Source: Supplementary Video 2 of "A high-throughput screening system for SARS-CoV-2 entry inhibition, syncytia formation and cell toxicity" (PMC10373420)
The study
The authors build a BSL-2 cell imaging assay for screening compounds that act on SARS-CoV-2 entry and its effects on host cells. It uses a replication-competent vesicular stomatitis virus carrying SARS-CoV-2 Spike in place of its own glycoprotein, with an eGFP reporter (VSV-eGFP-SARS-CoV-2).

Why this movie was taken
It is part of validating the reporter cells, with no test compound. Human SiHa cervical carcinoma cells stably express the receptor ACE2 fused to Cerulean (blue, described as membranous) and histone H2B-mCherry (red, nuclei). eGFP (green) is made from the virus and reports infection. Cells were incubated with virus for 1 h, then given fresh medium and filmed live by confocal microscopy (20X objective, 2X zoom). Four panels of the same field: blue top left, green top right, red bottom left, merge bottom right. One frame per hour, 34 frames; the printed clock (h:min:s) runs from 0 to 33 h. The caption says imaging started 1 h post-infection and continued to 33 h. Scale bar 50 µm.

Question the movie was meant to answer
After exposure to the virus, do the infection reporter, the cell outlines and the nuclei change, and if so when and in which cells?

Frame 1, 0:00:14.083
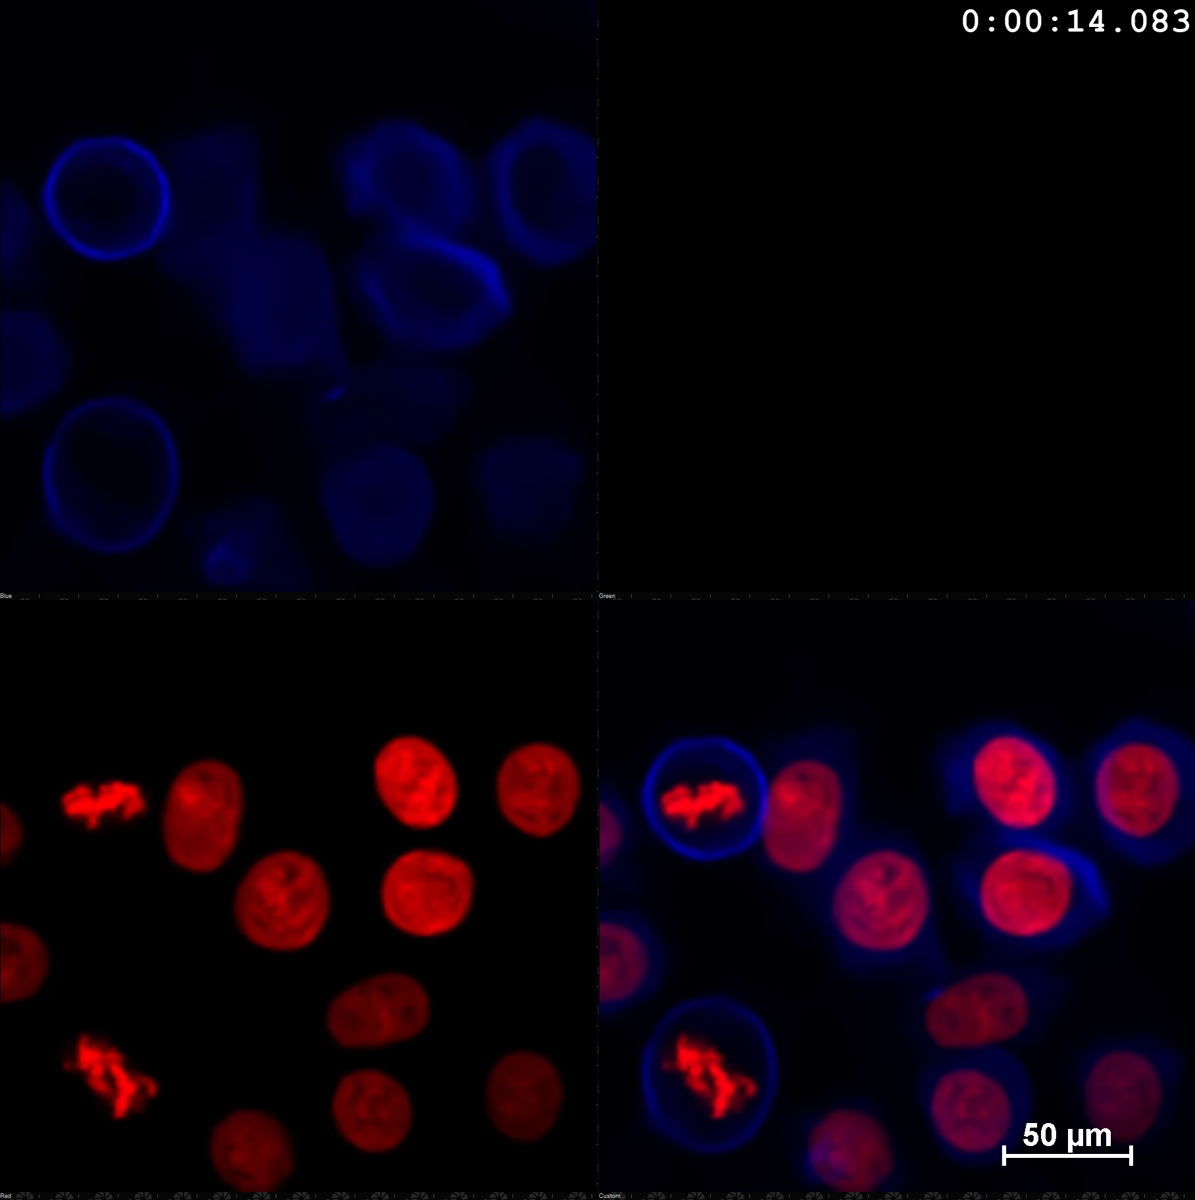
These SiHa carcinoma cells carry the entry receptor for a chimeric virus. ACE2-Cerulean offers Spike a docking site at the plasma membrane, and H2B-mCherry marks chromatin. From other work, Spike binds ACE2, host proteases prime it, and the viral and cell membranes fuse, at the surface or in endosomes. The VSV polymerase then transcribes the RNA genome in the cytoplasm, and eGFP is translated from viral mRNA. The reporter therefore marks viral gene expression, a step later than binding or entry. The movie asks which cells reach that step, and what happens to their membranes and nuclei.

About an hour after exposure the culture looks healthy and is still dividing. No cell shows detectable eGFP, as expected if any virus inside has not yet made enough protein; this cannot tell infected from uninfected cells. Most cells are in interphase, with smooth oval nuclei, textured chromatin and dark gaps that are probably nucleoli. Two cells have rounded up for mitosis, their condensed chromosomes gathered into ragged plates, in late prometaphase or metaphase. ACE2 outlines these two as thin, continuous rings. Interphase cells vary: a group of three shows broader rims, while flatter cells show a more diffuse signal, probably because membrane above and below blurs into the optical section, plus some intracellular ACE2. Receptor level also varies between cells, which might affect susceptibility.

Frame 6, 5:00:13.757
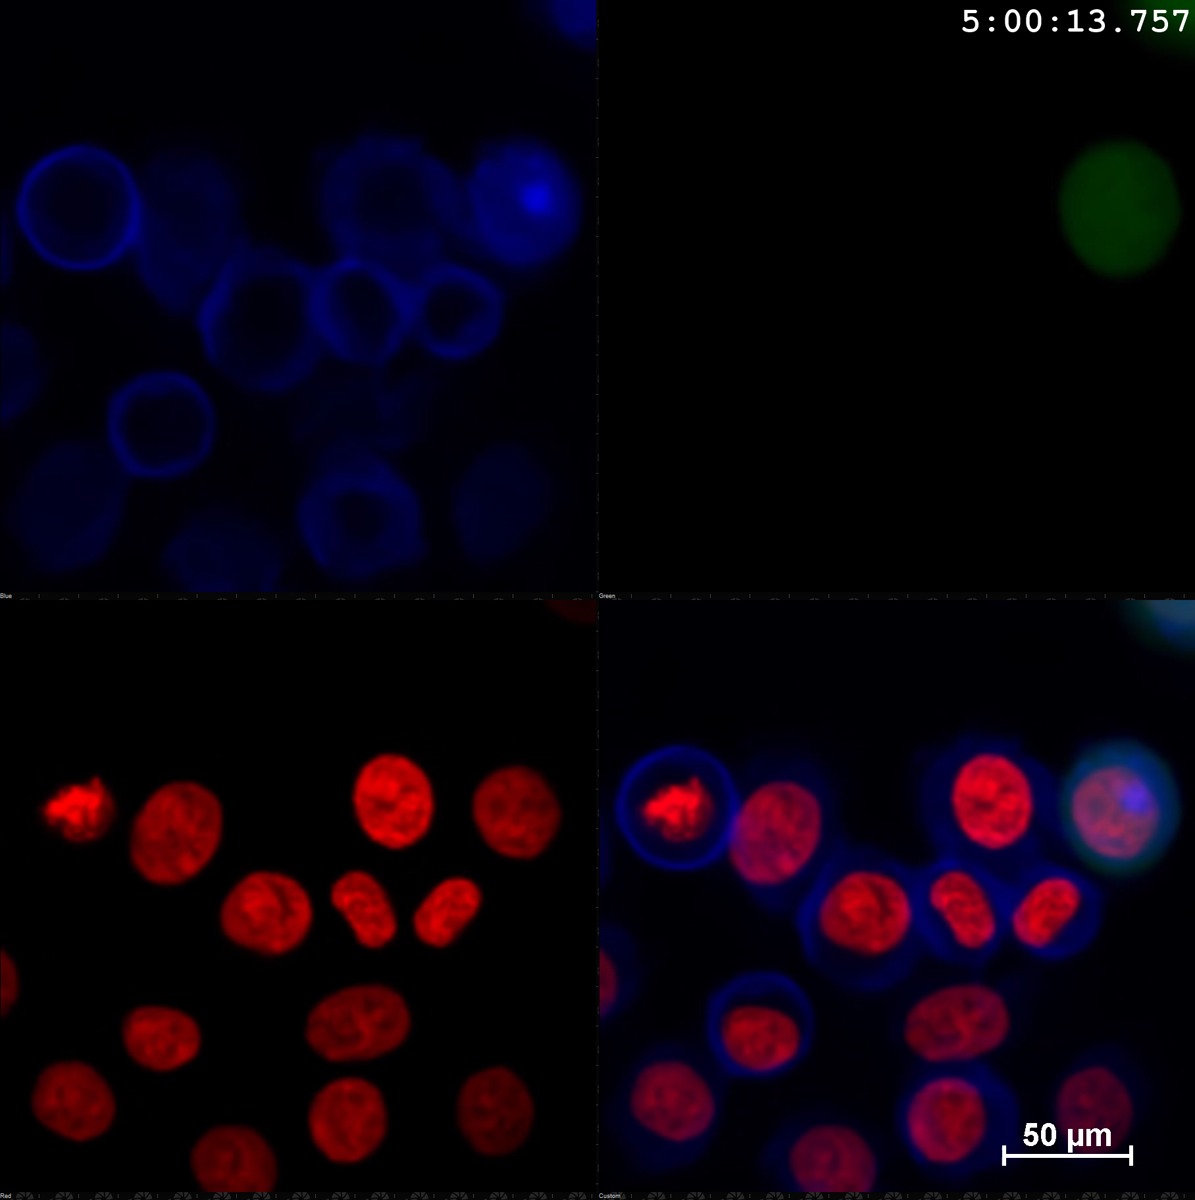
Viral gene expression has now begun in one cell in full view. The cell at the right edge of the group shows eGFP barely above background at 2 h and clearly from 3 h, still rising at 5 h, which fits polymerase building up viral mRNA. eGFP fills its nucleus as well, as expected of a small, freely diffusing protein. As the reporter builds, the ACE2 pattern changes: at 3 h the rim persists alongside a new bright spot beside or over the nucleus, and by 5 h a diffuse signal centred on the nucleus has replaced the rim. The spot has no matching eGFP peak, so it is probably ACE2 held in endosomes or Golgi. The haze rises together with eGFP, so bleed-through could supply much of it and hide a remaining rim. Its chromatin still looks like interphase. A second positive cell lies mostly out of view at the upper corner.

Reporter-negative cells keep cycling. One mitotic cell separates its chromosomes by 3 h, and a neighbour goes from interphase to two daughters between 2 and 4 h. The other original mitotic cell stays condensed throughout, suggesting a spindle-checkpoint delay; without eGFP, infection cannot be blamed.

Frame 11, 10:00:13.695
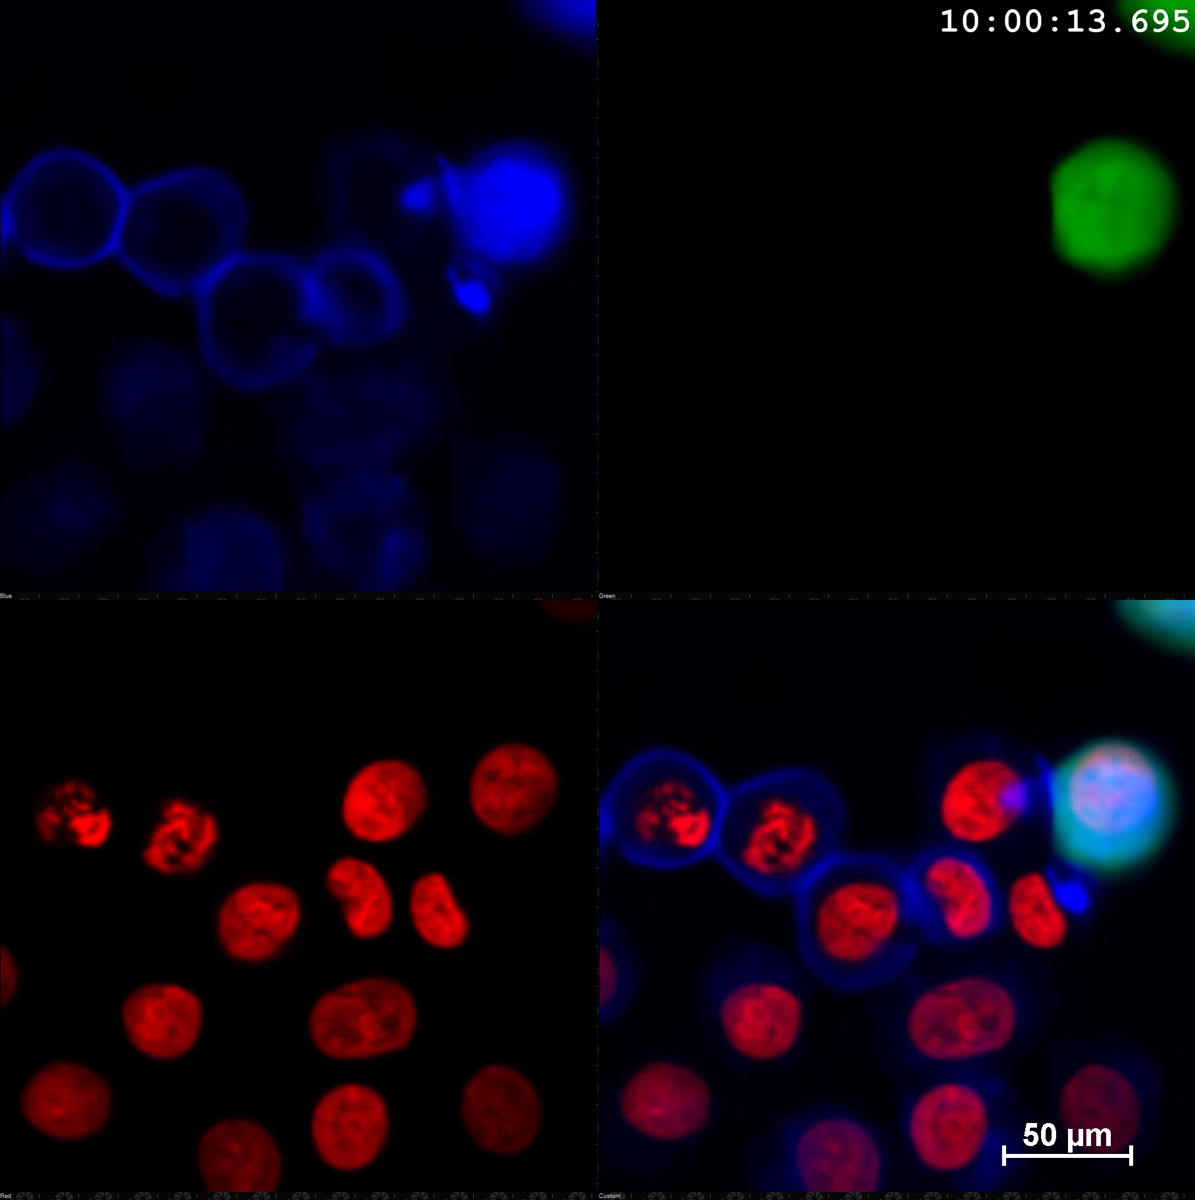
The infected cell now seems to be remodelling its neighbours' surfaces. The adjacent daughter cell loses its even ACE2 rim between 6 and 7 h, and its signal gathers into a bright patch facing the infected cell. The cell on the other side forms a similar patch by 9–10 h. The sister daughter, with no visible contact, keeps its rim. Probably Spike newly made on the infected surface binds and clusters ACE2 across the contacts, which in other cells can precede fusion. Neither neighbour shows clear eGFP, so cytoplasm has not detectably mixed.

Viral expression keeps climbing in the infected cell, whose chromatin remains interphase-like. Its ACE2-channel signal also rises, but covers the nucleus as eGFP does, so bleed-through probably contributes.

The stalled mitotic cell never splits its chromosomes into two sets; they scatter instead, perhaps through cohesion fatigue. Its neighbour rounds up, sharpening its ACE2 rim, and has condensed chromosomes by 10 h.

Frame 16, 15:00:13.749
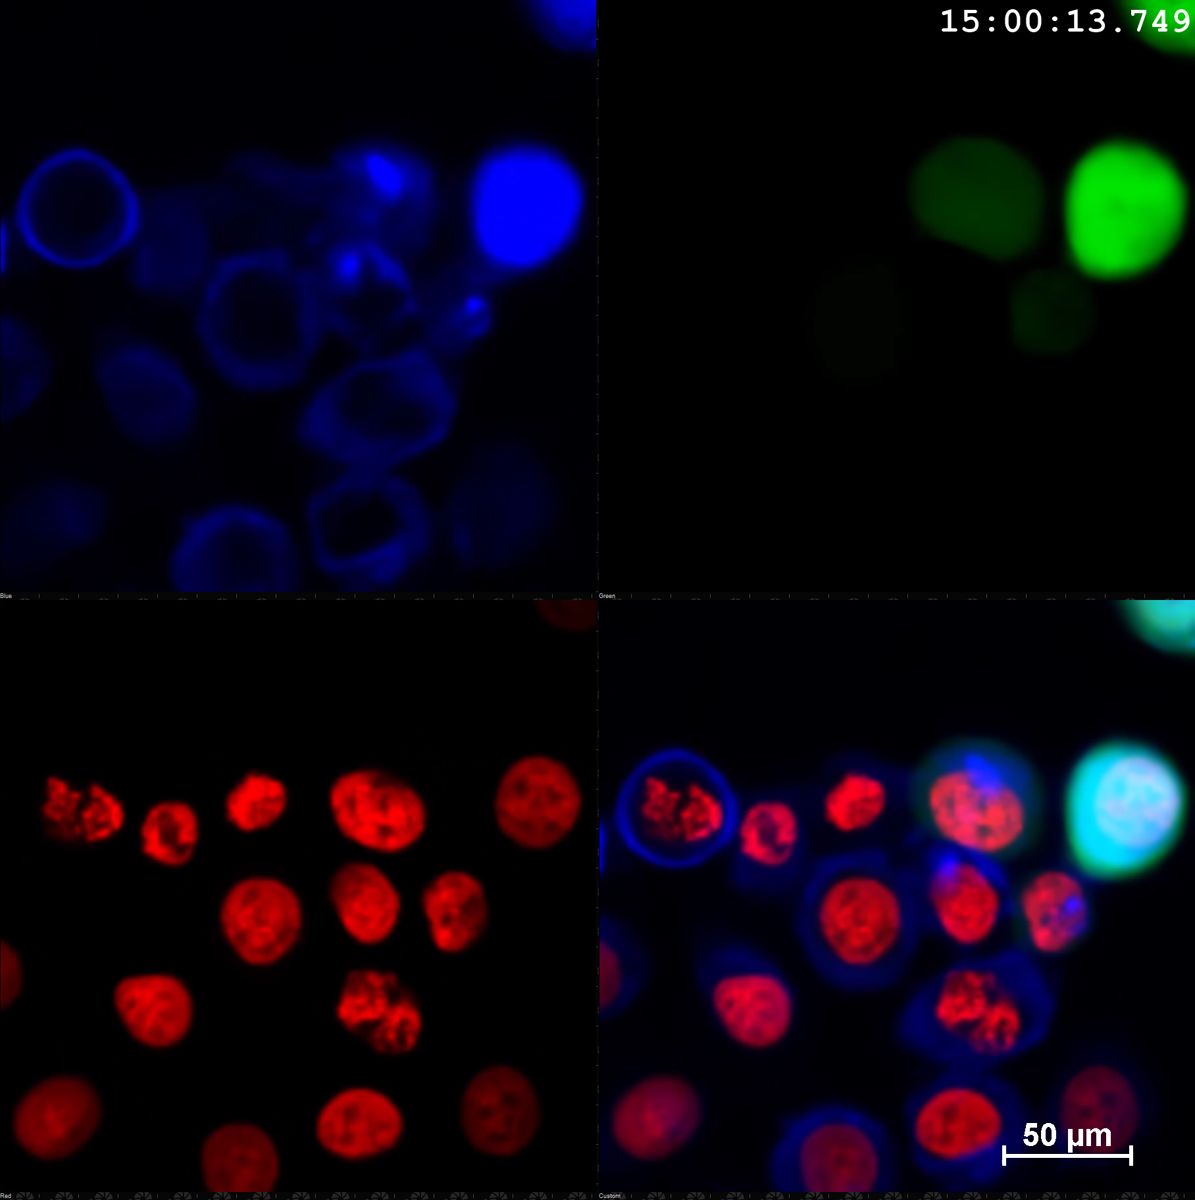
Infection is now showing in the two neighbours whose ACE2 had clustered. The upper neighbour has faint eGFP from about 11 h and the adjacent daughter from about 13–14 h, each rising gradually while the first infected cell keeps brightening. Full fusion would probably mix cytoplasm quickly, so the slow rise and separate cell bodies favour local transfer of new virus, though late primary infection or a small fusion pore remains possible. Redistribution precedes the reporter in both, as expected if Spike contact comes first. Contact is not the only route, however. The large interphase cell beyond the sister daughter, which does not touch the first infected cell, carries a trace of eGFP that creeps up from 11 to 15 h while its ACE2 rim stays even. That cell was probably infected separately and expresses the virus weakly.

In the upper neighbour, the ACE2 patch moves from the contact to beside the nucleus, whose edge it seems to indent, suggesting internalised ACE2. The sister daughter's rim breaks into patches at 15 h without clear eGFP, so it may be next. The rounded neighbour of the stalled cell divides by 11 h, while the stalled cell stays condensed. A large reporter-negative cell condenses its chromatin between 14 and 15 h, probably entering mitosis.

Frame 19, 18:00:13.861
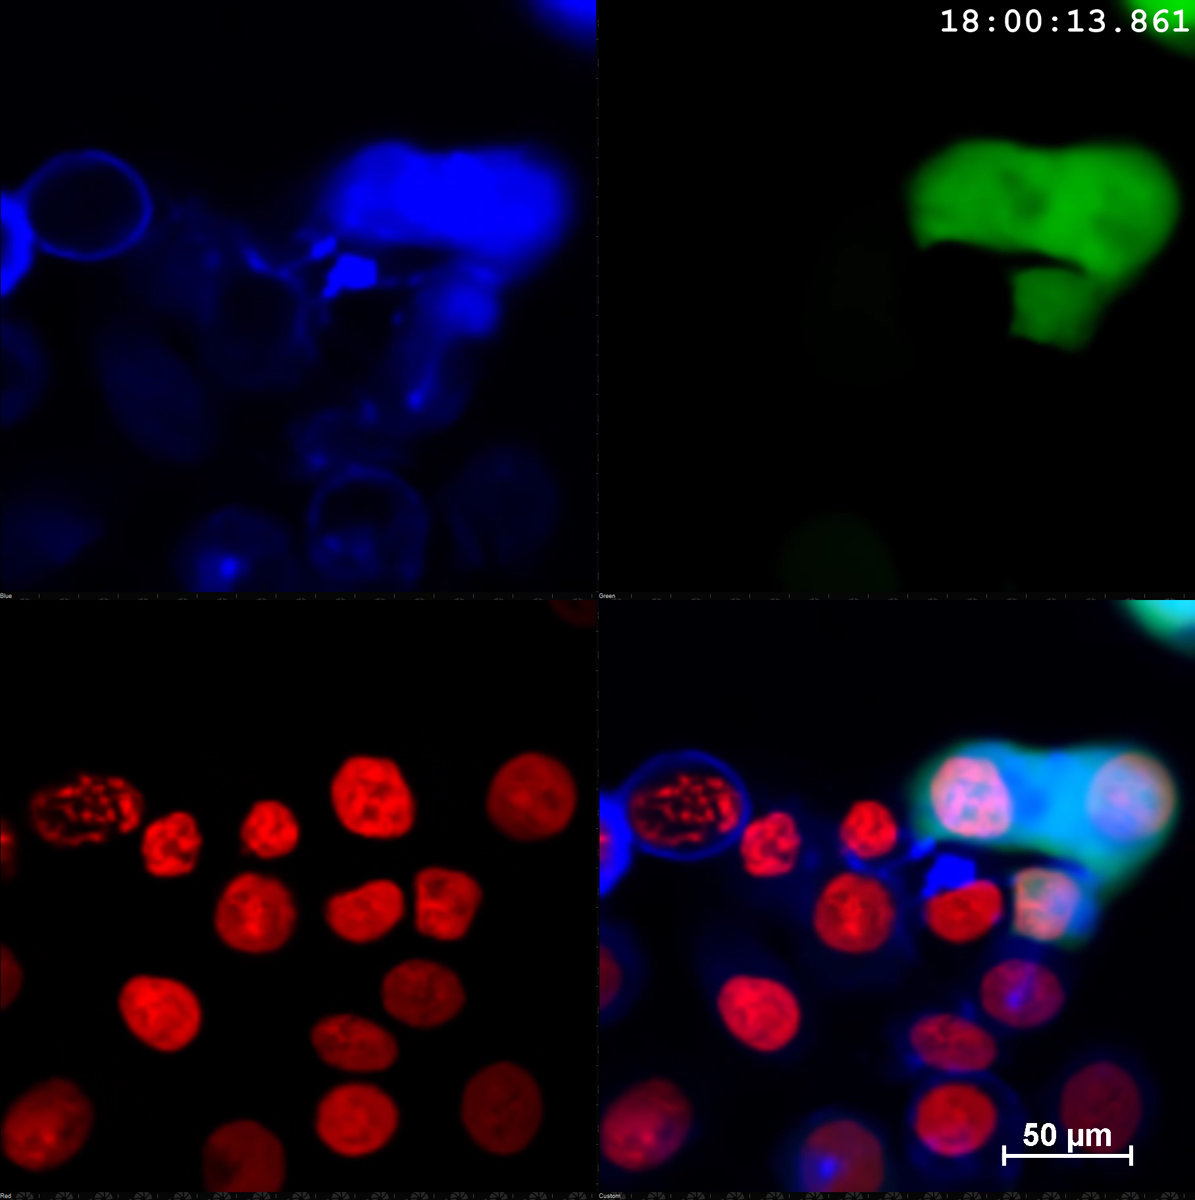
Spike-driven cell fusion has probably now joined the infected cells into a syncytium. Between 17 and 18 h the first infected cell loses about 40% of its eGFP while the upper neighbour roughly doubles. The two reach the same level with no boundary between them, so cytoplasm has mixed rather than eGFP simply being newly made. The adjacent daughter also more than doubles in the same hour and appears connected, though it is still dimmer, and the three nuclei stay separate. Spike on infected surfaces probably engaged neighbouring ACE2 and opened pores that then widened quickly. Small pores may therefore explain more of the earlier slow eGFP rise than I allowed, though virus transfer remains possible.

The sister daughter has packed its ACE2 into a dense body that flattens its nucleus, yet shows no clear eGFP: Spike contact without detectable mixing. Away from the cluster, a lower-edge cell gains faint eGFP from 16–17 h and an ACE2 spot by 18 h. Its eGFP-dark neighbour already gathers ACE2 into a patch on its lower side at 16 h. An infected cell out of view could be engaging them; released virus or delayed primary infection is also possible.

The large mitotic cell reaches anaphase at 16 h and yields two daughters; the stalled cell stays condensed with its ACE2 rim intact.

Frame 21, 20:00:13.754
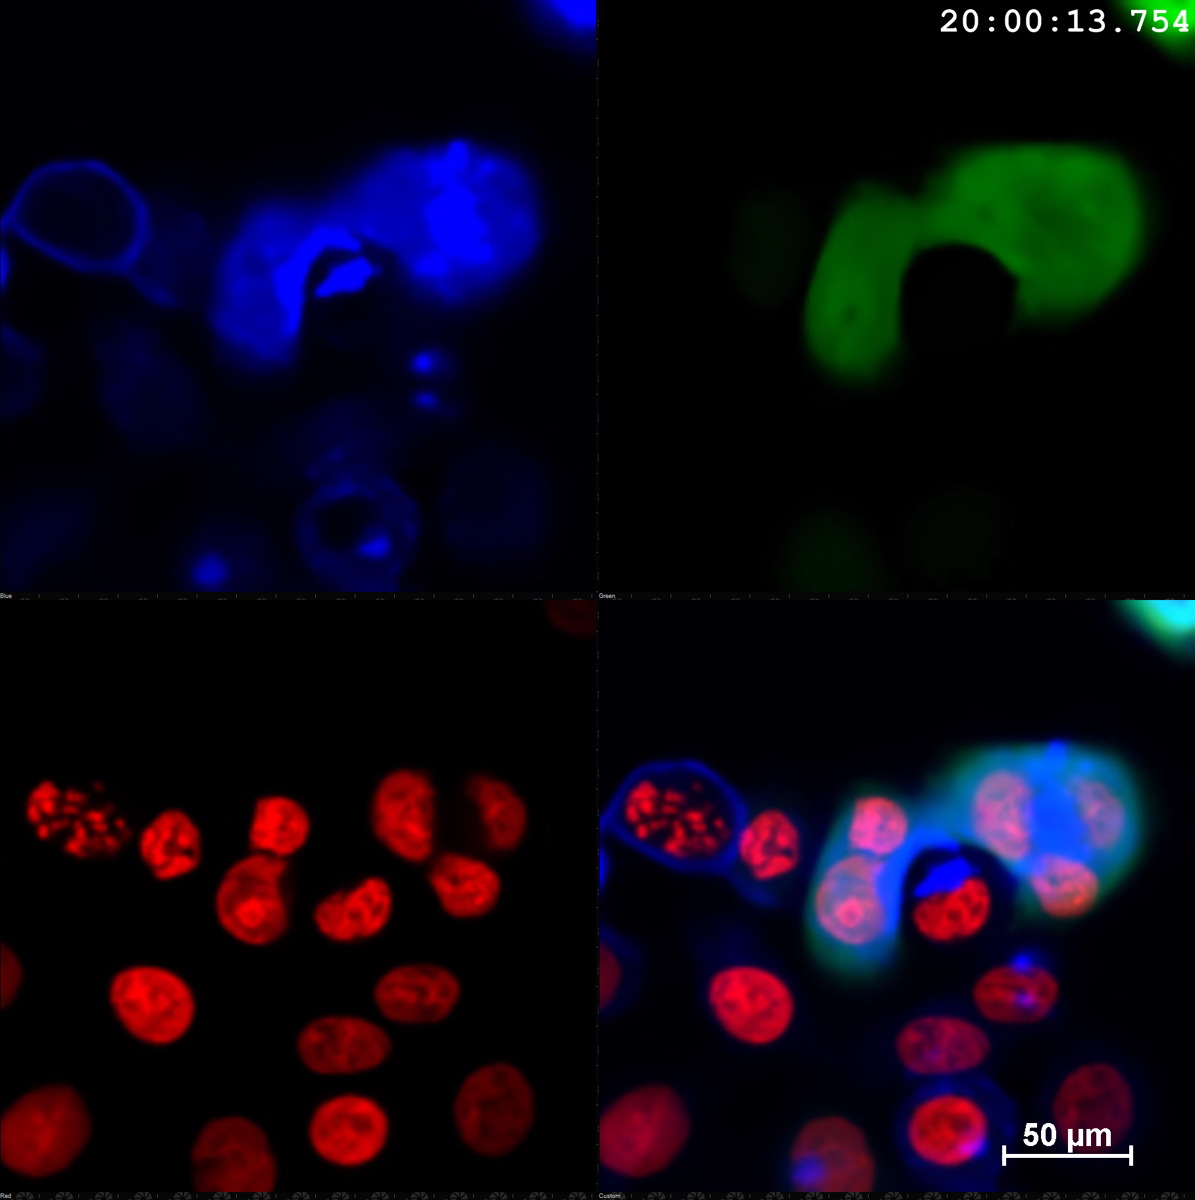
The syncytium has grown by a second fusion, now holding at least five nuclei. Next to it, the large cell that had carried only trace eGFP becomes faintly positive at 19 h, about five times brighter than at 18 h. By 20 h that cell and the small nucleus beside it, from a daughter born at 11 h, lie in cytoplasm nearly as bright as the syncytium and continuous with it, while the original body dims by over a quarter: dilution by mixing, probably after a small pore. The first three nuclei crowd around a dense ACE2 mass and flatten against it, probably pooled membrane gathered by microtubule motors. eGFP is no brighter there, so the mass is not bleed-through.

The sister daughter stays at or barely above background in eGFP though nearly surrounded, its nucleus indented by packed ACE2. Perhaps internalisation has left too little surface receptor to fuse, so contact alone is not enough.

The other daughter of the 11 h division, next toward the stalled mitosis, turns faintly positive. Away from the cluster, the lower-edge cell brightens slightly. Its neighbour, whose ACE2 patch was present at 16 h, now has barely detectable eGFP, so redistribution again comes first. The stalled cell keeps its ACE2 rim and scattered chromosomes.

